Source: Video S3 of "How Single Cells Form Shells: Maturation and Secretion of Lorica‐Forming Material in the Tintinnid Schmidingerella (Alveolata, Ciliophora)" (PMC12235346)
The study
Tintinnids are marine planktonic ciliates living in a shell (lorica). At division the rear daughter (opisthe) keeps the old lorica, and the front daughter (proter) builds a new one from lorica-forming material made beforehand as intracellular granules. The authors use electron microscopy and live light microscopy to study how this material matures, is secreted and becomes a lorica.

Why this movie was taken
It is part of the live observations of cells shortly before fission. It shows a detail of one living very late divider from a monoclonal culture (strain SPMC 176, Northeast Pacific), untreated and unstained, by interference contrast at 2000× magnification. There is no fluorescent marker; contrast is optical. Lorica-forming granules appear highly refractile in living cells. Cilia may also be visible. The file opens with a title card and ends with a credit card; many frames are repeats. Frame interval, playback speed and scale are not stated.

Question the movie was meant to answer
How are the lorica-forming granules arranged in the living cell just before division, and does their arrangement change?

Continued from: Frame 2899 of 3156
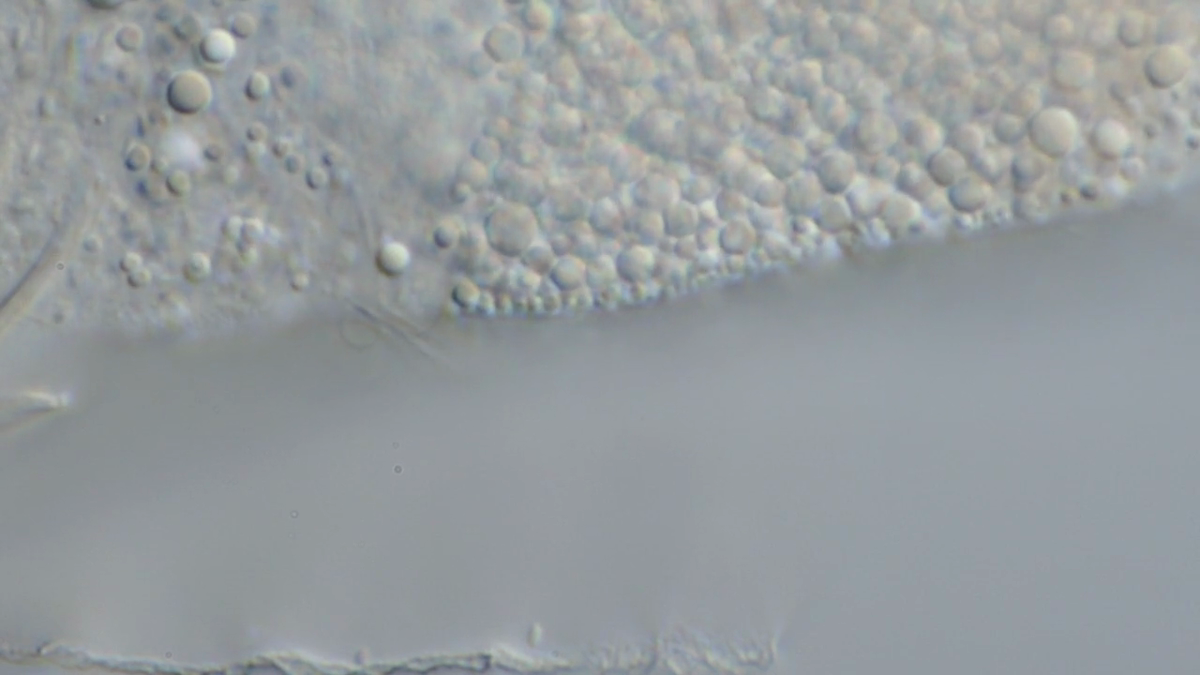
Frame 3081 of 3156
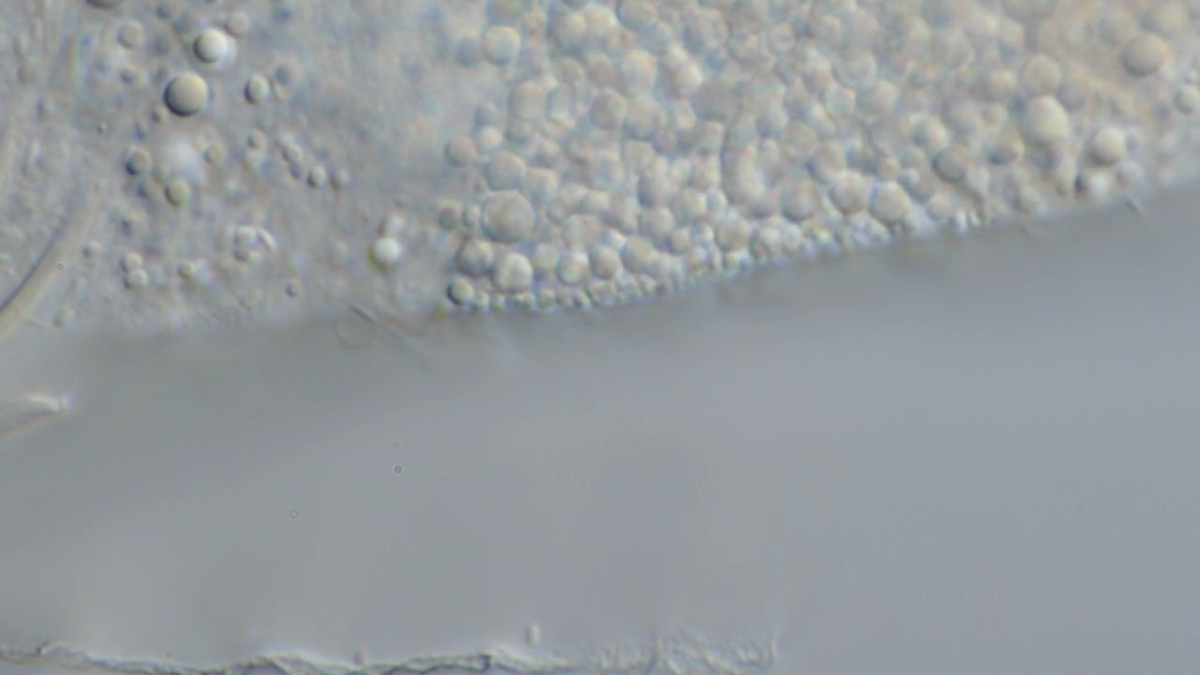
The cell keeps its fine granules pressed against the membrane while larger ones behind them keep swapping neighbours, so the cortical layer remains the steadier part of the store. Far along the free edge, the cluster of tiny granules persists as the two medium granules above it separate and lose their outlines. At the rounded corner a medium granule now sits directly behind the fine row, where several small ones lay before. The row itself is no thicker than at the start of the clip, which argues against steady loading, though a different depth could also matter.

Late on, near frame 3055, the cell jerks once more: it draws in slightly, jumps outward and begins to settle. Much of the lobe blurs just before and sharpens with the jump, so a tilt is changing the depth in view. The sphere beside the lobe dims and returns with its small companion in the same few frames, for the same reason.

The large granule far along the edge looks lobed, then rounder, then lobed again without moving away, and an elongated body appears inside the lobe. Both are more likely overlapping granules than fusion.

The large loose inclusions barely move, and no secretion is seen. The movie thus supports a size-sorted, cortically held store, but has not shown a granule migrating to the membrane.

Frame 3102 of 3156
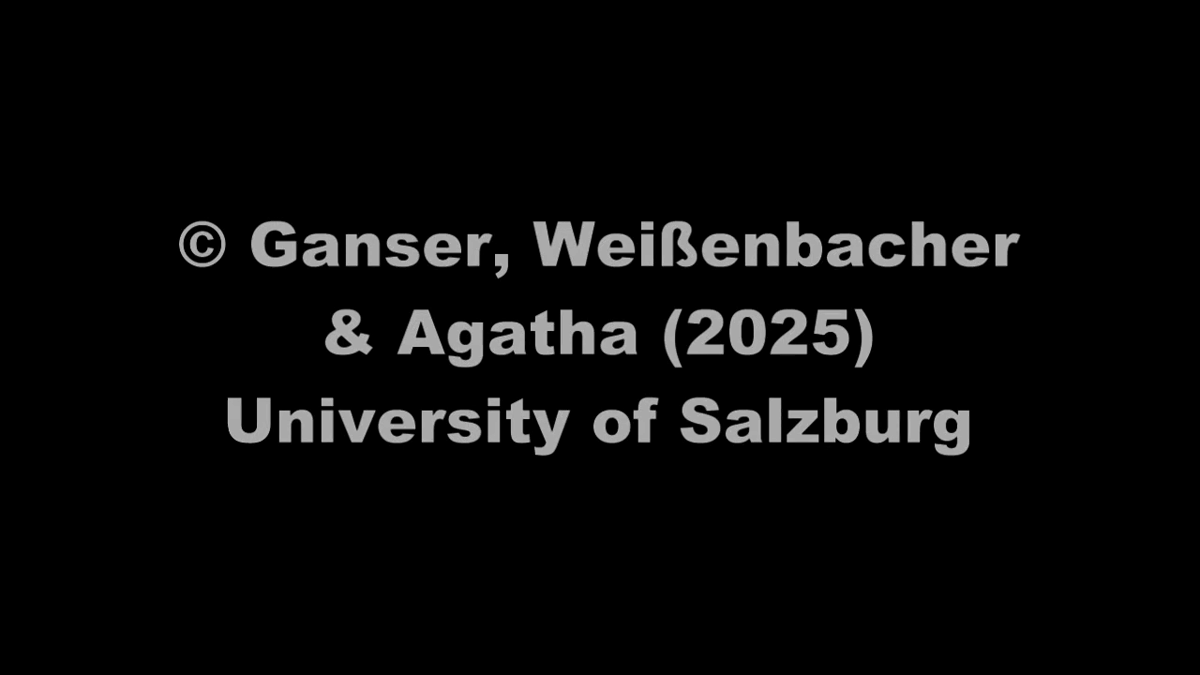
The cell is last seen with its store still loaded and nothing released: the fine granules keep their row beneath the membrane, larger ones sit directly behind, and neighbours do not change before the recording fades out to the credit card. The fade is editing, so it says nothing about the granules' fate.

The movie therefore answers the first part of its question better than the second. Just before division, this cell holds a size-sorted store with small granules at the cortex, and that layout recurs in every clip while larger granules jostle behind it and the whole cell jerks from time to time. The same stripe of small granules around bigger ones is found in fixed very late dividers (PMC11853588), so it is probably a regular stage and not a quirk of this cell. A lasting cortical row is what docking before exocytosis would produce, though packing of small spheres into the narrow edge is not excluded. The migration named on the title card may have happened earlier, or too slowly or in another plane, but no granule was followed to the membrane. Secretion and lorica building by the proter also lie outside what was recorded.

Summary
Before it divides, this tintinnid stockpiles the wall material from which the front daughter will build a new lorica. From frame 78, refractile spheres, most of them probably lorica-forming granules, pack one lobe of the cell. Larger ones fill the interior and fine ones line the membrane. This sorting recurs in all five clips, which start near frames 78, 1079, 1541, 1905 and 2514, although a few larger granules also reach the margin. Fixed very late dividers show the same stripe of small granules around bigger ones in the front daughter (PMC11853588).

The whole cell also jerks again and again, near frames 103, 229, 409, 559, 655, 817 and 931, 1135, 1279 and 1411, 1633 and 1816, 1969 and 2113, and 2566, 2734, 2875 and 3055. The lobe jumps outward by about one small granule's width, then settles back, while debris outside stays fixed. The jerks come mostly 100 to 190 frames apart, with a weaker stretch after 2113. They tilt the cell, so some apparent changes, as near 1128–1135, are the tilt bringing another depth into view.

Between jerks, store granules mostly jostle with neighbours, while inclusions in the looser cytoplasm drift toward the lobe (78–463) and later away from it (848–1051), as weak flow would cause. Fine granules persist at the cortex to the end of the last clip, before the credits at 3102. No secretion, fission or lorica building is visible.

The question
The movie answers this partly. The arrangement is clear: small granules form a cortical layer, one to several deep, with larger granules inside (frames 78, 1079, 1513, 2108 and 2514). The layer is uneven, and its apparent depth varies with the plane viewed.

Whether the arrangement changes is less clear. Neighbours swap, especially between 2514 and 3081, but the overall sorting holds. At the rounded corner the fine layer is about two small granules deep and shows no steady thickening in the first, fourth and fifth clips, where it can be measured best. The deepening that seemed visible by 848 is therefore not evidence of loading. The jerks move the store as one and leave it no more reshuffled than quiet stretches do. The migration named on the title card remains the authors' interpretation, since no granule was followed from interior to membrane. It could have happened earlier, which fits the shift of material into the front daughter seen across fixed division stages (PMC11853588), or more slowly or in another plane.

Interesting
First, fine granules stay at the membrane while granules behind them exchange neighbours (2514–3081). They may be docked, or wedged into the narrow edge. Retention is fairly well supported, docking only weakly. Tracking in fast focal stacks, plus electron tomography for tethers, would separate these.

Second, the cilia change posture with the jerks. Long lines at the corner turn into short dashes as the lobe jumps and lengthen again afterwards (clearest at 931, 1633, 1816 and 2108). Bouts of ciliary beating may push the cell, or a contraction may bend the cilia passively. The coupling is fairly clear, its direction is not. High-speed imaging of cilia and cell outline together would show which moves first.

Third, the packed store keeps a definite boundary against clear cytoplasm without a visible membrane (1905–2486). Cytoskeleton or crowding might hold it together. The gap is clear in that clip, but its cause is a guess. Staining actin and microtubules, or disrupting them with drugs, would test it.

